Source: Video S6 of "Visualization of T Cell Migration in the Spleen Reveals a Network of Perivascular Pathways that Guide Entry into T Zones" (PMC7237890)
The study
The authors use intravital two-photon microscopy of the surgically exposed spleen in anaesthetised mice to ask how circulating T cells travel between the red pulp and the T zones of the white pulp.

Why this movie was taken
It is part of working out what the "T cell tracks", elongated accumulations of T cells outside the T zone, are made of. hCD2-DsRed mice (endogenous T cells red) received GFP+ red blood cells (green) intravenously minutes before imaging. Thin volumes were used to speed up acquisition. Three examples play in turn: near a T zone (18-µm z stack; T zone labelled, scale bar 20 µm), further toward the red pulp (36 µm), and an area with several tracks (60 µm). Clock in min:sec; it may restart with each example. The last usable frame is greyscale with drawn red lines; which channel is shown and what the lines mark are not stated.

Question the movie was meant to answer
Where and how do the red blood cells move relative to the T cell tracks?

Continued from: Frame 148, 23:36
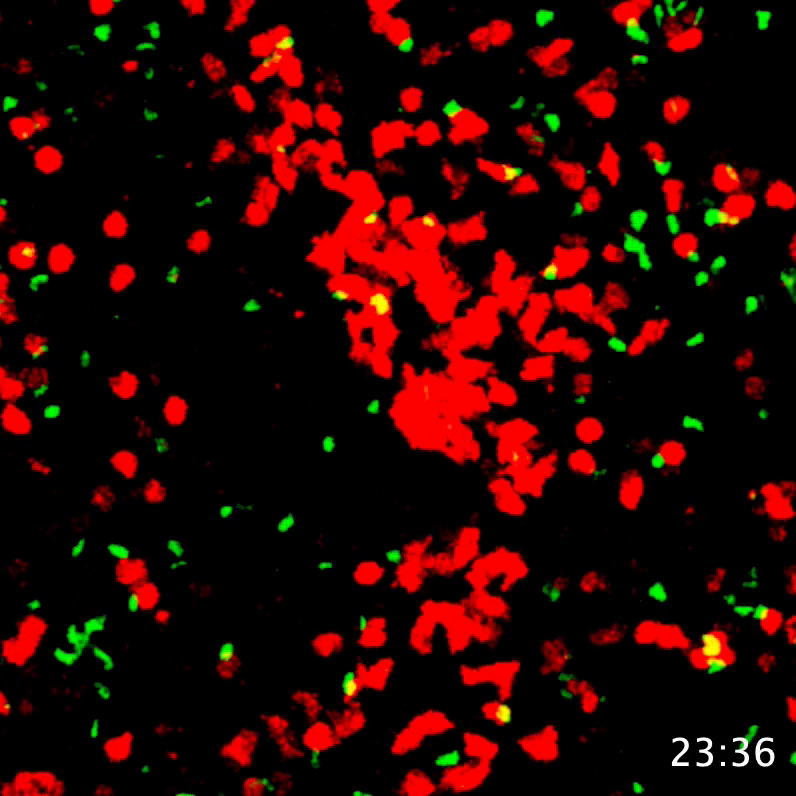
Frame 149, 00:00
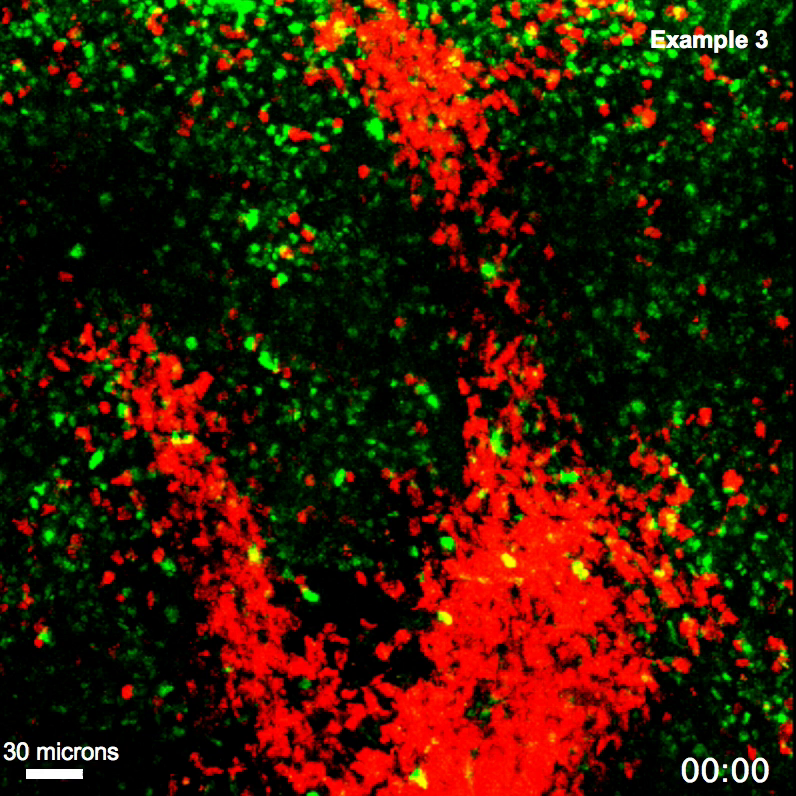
This third site takes in a wider piece of spleen and suggests that T cell tracks are extensions of a larger T cell territory. DsRed+ cells pack into a broad mass that is probably a T zone, though it is not labelled here. One track leaves it, thins to a loose chain of T cells, and lines up with a dense cord in the area richest in red cells, probably red pulp. A second track runs alongside and converges with the mass. This layout would suit routes linking red pulp to T zone, but one view cannot show which way T cells travel.

Near the mass, T cells flank an elongated labelled body within the first track, reminiscent of the sleeve-like arrangement at the earlier sites. Flow cannot be judged yet, and this deep stack superimposes cells from different levels. Some bright bodies look larger than single red cells; they may be clusters, or phagocytes that have taken up labelled cells.

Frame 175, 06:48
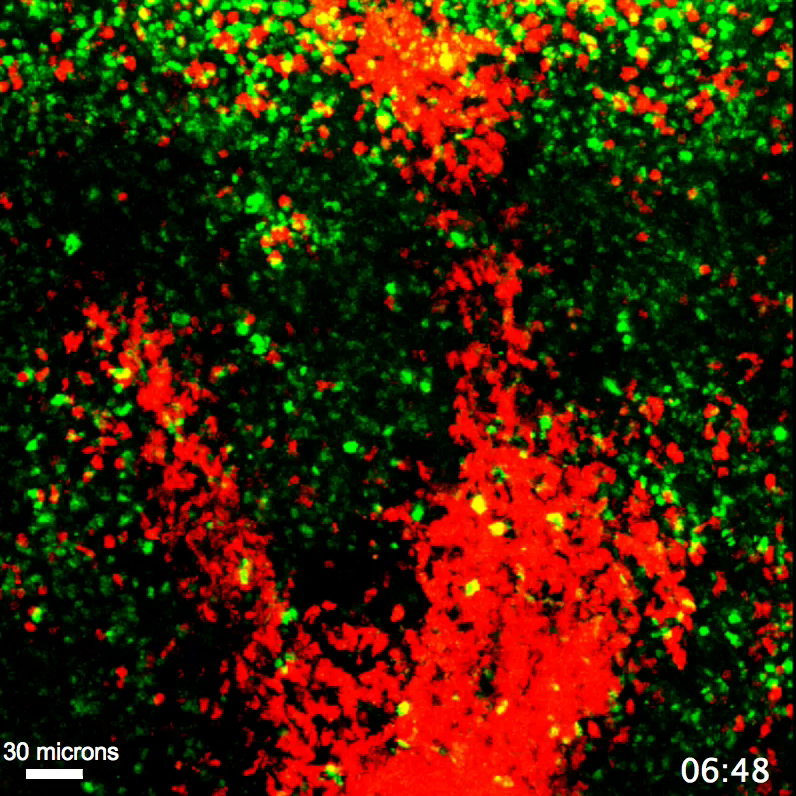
The first track now appears to carry a perfused vessel that continues into the probable T zone. At 00:24 a labelled streak nearly 30 µm long lies in its red-pulp cord. At 01:36 labelled blood draws a thin line through the track's base, and fainter segments carry it deeper among the packed T cells; at 02:00 a bent streak lies on the same route inside the T zone, and by 03:12 only a faint deep segment remains. A central arteriole would suit this course, though vessel type and flow direction are not shown. At 03:36 labelled cells also line up along the inner second track, the first hint of a vessel there.

Farther out, T cells fill much of the loose chain by 05:12, then leave it thin next to the red-pulp cord by 06:48. Nearer the mass they form two strands around a gap, again like a sleeve. Individual paths, and so net entry, remain unresolved.

Several larger bright bodies in the mass linger throughout but shift by about 20 µm or more, further than most similar bodies outside the T zone. Passive red cells would not do this alone, so phagocytes carrying labelled material look likelier, although crowding T cells could push them.

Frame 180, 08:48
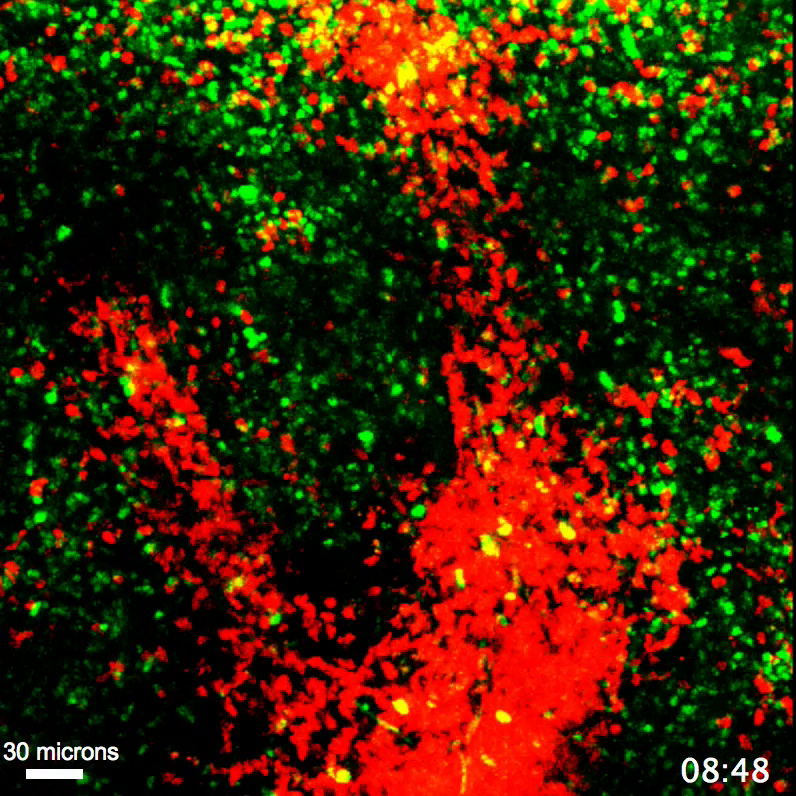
Blood again runs along the second track, which strengthens the case for a vessel there. Labelled cells draw short streaks among the T cells where this track meets the mass at 07:12, and at 08:00 an almost continuous curve of roughly 80 µm follows the inner track toward the probable T zone; streaks at 08:24 and 08:48 reuse its inner part. Inside the T zone, streaks recur and by 08:48 a thin, curving one runs about 70 µm beside a narrow dark slit between packed T cells. This may be a vessel from which the track vessels branch, but a junction is not resolved, nor is flow direction.

T cells reoccupy the gap beside the red-pulp cord: sparse at 06:48, bridged by 07:36 and still a loose chain at 08:48. They probably crawled in along the same perivascular guide, possibly from the cord, but individual paths are unresolved. Nearer the mass they still flank a gap.

The bright bodies in the mass linger close to fast blood without joining it, so they probably lie outside the lumen.

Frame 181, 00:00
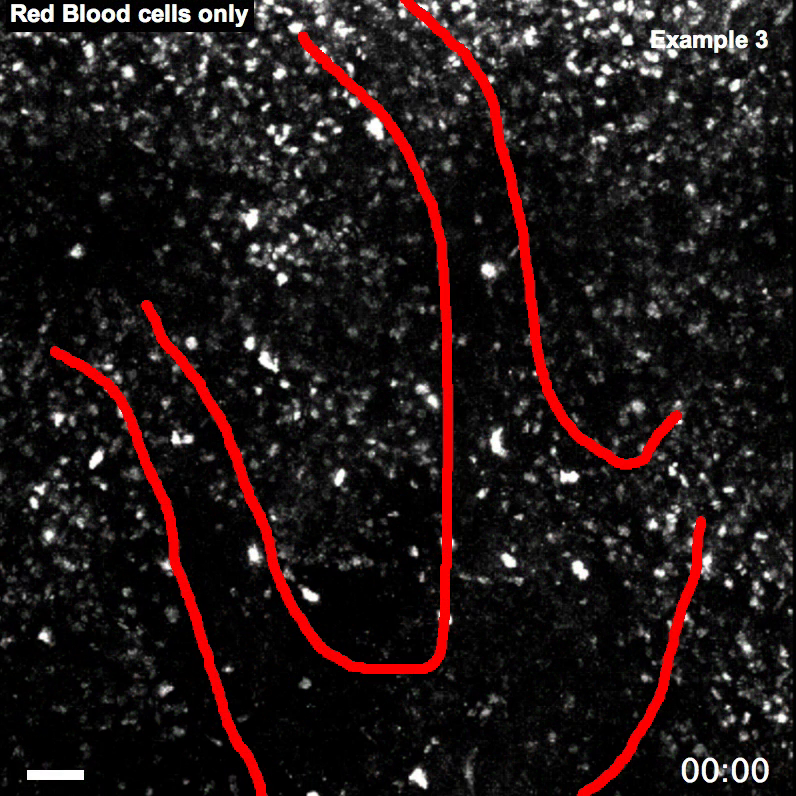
This is the third site again from its start, now showing only the labelled red blood cells, so the difference from 08:48 is not a biological change. The drawn lines closely match the edges of the two T cell tracks and the probable T zone, and presumably trace them.

Without the T cells, the blood compartments are easier to separate. Red cells crowd the probable red pulp, including the first track's outer end, but become sparse inside both tracks and sparsest deep in the T zone. So the tracks are not blood-filled channels across their width, which fits T cells crowding tissue around narrow vessels. Neither track shows a clear streak, but passages were intermittent and one view cannot exclude flow. A faint curved line deep in the T zone lies close to the streak path at 08:48, perhaps the same vessel.

The larger bright bodies also appear in this channel, consistent with phagocytes holding GFP+ cells, although autofluorescent phagocytes could look similar.

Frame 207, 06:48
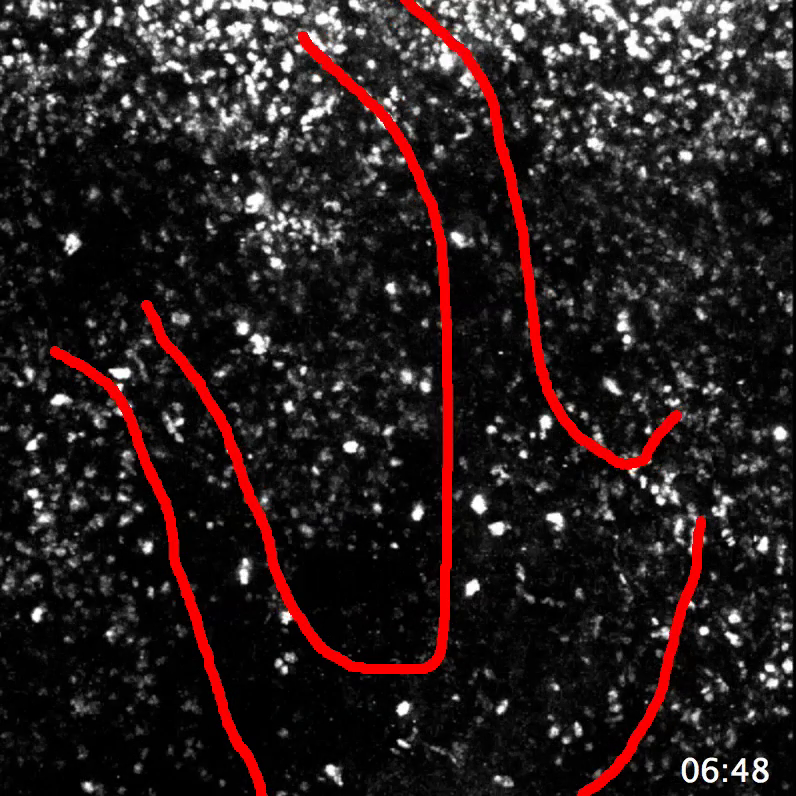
Red blood cells pass quickly through a narrow vessel that runs from the base of the first track deep into the probable T zone. Without the T cells in view, the 01:36 passage appears as an almost continuous, bent line close to 190 µm long, and at 02:00 about 145 µm of the same bent route is traced again, brightest deeper in. The dark tissue around it fits T cells surrounding a small lumen. At 02:48 and 03:12 a faint segment lies on its deep part, where the faint line at 00:00 also lay, and at 06:48 short curved traces again lie near that route, so the path persists between passages. At 03:36 a beaded line about 70 µm long also runs along the inner second track into the T zone, with a short streak there at 06:24, so that track too carries flowing blood. A central arteriole with branches remains plausible, but flow direction is unreadable.

Labelled cells in the probable red pulp brighten by about half up to 01:12, fade by 02:48 and brighten again. This is a fluctuation, more likely a change in depth than steady accumulation. Both tracks' inner parts stay sparse, so red cells do not spread into them as they do in red pulp.

The larger bright bodies change position within the T zone, more consistent with motile, labelled or autofluorescent phagocytes than lodged red cells.

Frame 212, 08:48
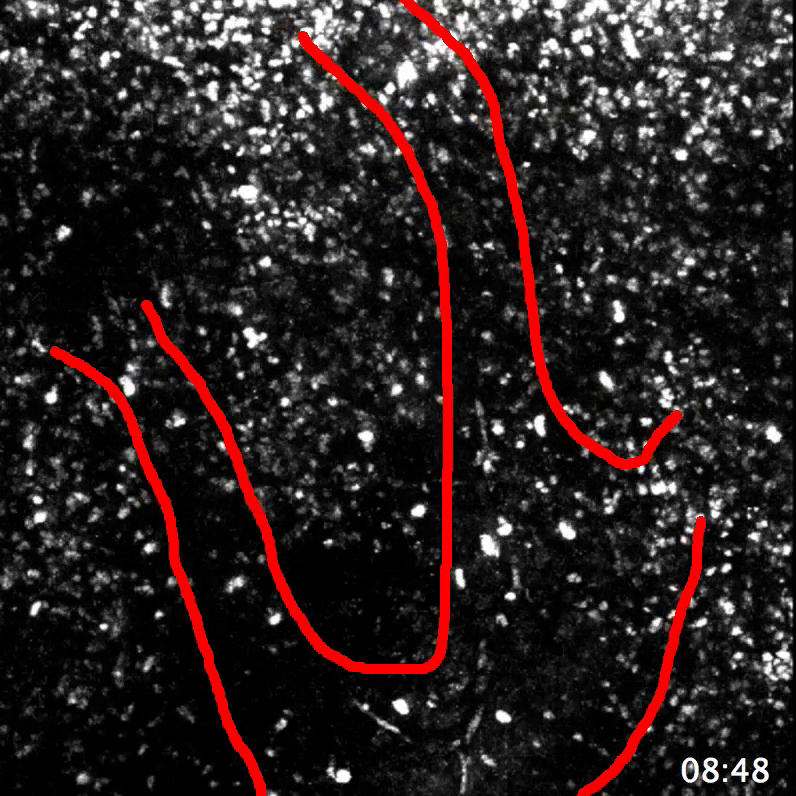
Red blood cells run rapidly through narrow vessels inside both tracks, and these vessels appear to converge within the probable T zone. At 08:00 labelled blood traces an almost continuous curve, roughly 80 µm long, from the inner second track into the T zone, on the route used at 03:36. Passages at 07:12, 08:24 and 08:48 reuse its inner part. A second line at 08:00 ends close to this curve deep in the T zone, as expected of branches from a shared arteriole, though no junction is resolved.

The first track carries streaks near its red-pulp end at 08:24, then aligned segments from its inner part into the T zone at 08:48. This supports a vessel spanning much of the track, but not a flow direction.

Red cells remain crowded in the probable red pulp and sparse around these lines, so fast flow stays confined to narrow lumens. T cells packed around them are therefore probably crawling outside the blood, although no vessel wall is labelled.

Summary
In the spleen, blood runs quickly through narrow vessels, and T cells gather around them in tracks that lead to the T zone. Near the labelled T zone (00:00–05:00), red cells streaked through the gap between two T cell bands (from 00:10, longest at 01:16, about 85 µm), with a probable side branch from 02:27, while many in the probable red pulp barely moved. T cells in this track drifted toward the T zone by about 1.4 µm/min on average, unlike cells outside it. Further out (00:00–23:36), streaks reused fixed routes along a second track, including the middle line at 00:24, 08:48 and 21:36 and a long curve at 21:12. Its T cells crawled independently of the flow: the lower cord was dense at 13:12, broken by 16:48, compact again by 19:12 and loose at 23:36. At the third site (00:00–08:48), two tracks joined a probable T zone. Streaks at 01:36, 02:00, 03:36, 08:00 and 08:48 traced vessels from them into it, apparently converging like branches of a shared arteriole. The T cells are probably crawling on perivascular stroma, but no stroma or vessel wall is labelled.

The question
Partly answered. The movie shows well where red cells move: fast and intermittently, in thin lines along the track axes, with T cells alongside. Outside, most linger in probable red pulp, although some streaks mark other vessels. The best evidence is 01:16 in the first example; 00:24, 08:48 and 21:12–22:48 in the second; and 01:36, 02:00 and 08:00 in the third. The red-cell-only replay, in which the lines presumably trace the tracks and T zone, shows red cells sparse inside apart from these streaks. So the tracks surround vessels rather than being blood-filled channels; another movie of this study, with T cells around a dextran-filled vessel, agrees. Flow direction, vessel type and T cell position relative to the wall remain unresolved here. From other work, central arterioles branch into terminal arterioles that release blood into the marginal sinus and red pulp (PMC10761324), so blood would be expected to leave the T zone while T cells crawl toward it.

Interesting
1. A DsRed+ streak of nearly 40 µm or more crossed the upper part of the second track at 14:48, close to the red cell route, and was gone by 15:12. It may be a T cell carried in the vessel inside the track, so blood-borne and crawling T cells could share one route. Confidence is moderate to low. Fast line scans with a plasma dye would test it.

2. Bright bodies larger than red cells shifted by about 20 µm or more within the probable T zone. They may be phagocytes holding labelled red cells, or autofluorescent phagocytes. Confidence is moderate that they are not free red cells and low on identity. Macrophage reporters and control mice without GFP+ cells would distinguish these.

3. T cells drifted toward the T zone in the first example, whereas the second track, farther out, rearranged over nearly 24 minutes without clear net advance, its lower cord loosening and re-forming along nearly the same route. A stable guide may outlast changing traffic, with directional bias perhaps stronger near the T zone. Confidence is moderate for the drift and low for the cause. The study reports that T cells lacking CCR7 still use the tracks but lose direction; photoconverting T cells at set distances from the T zone in a stromal reporter mouse could show where the bias begins.

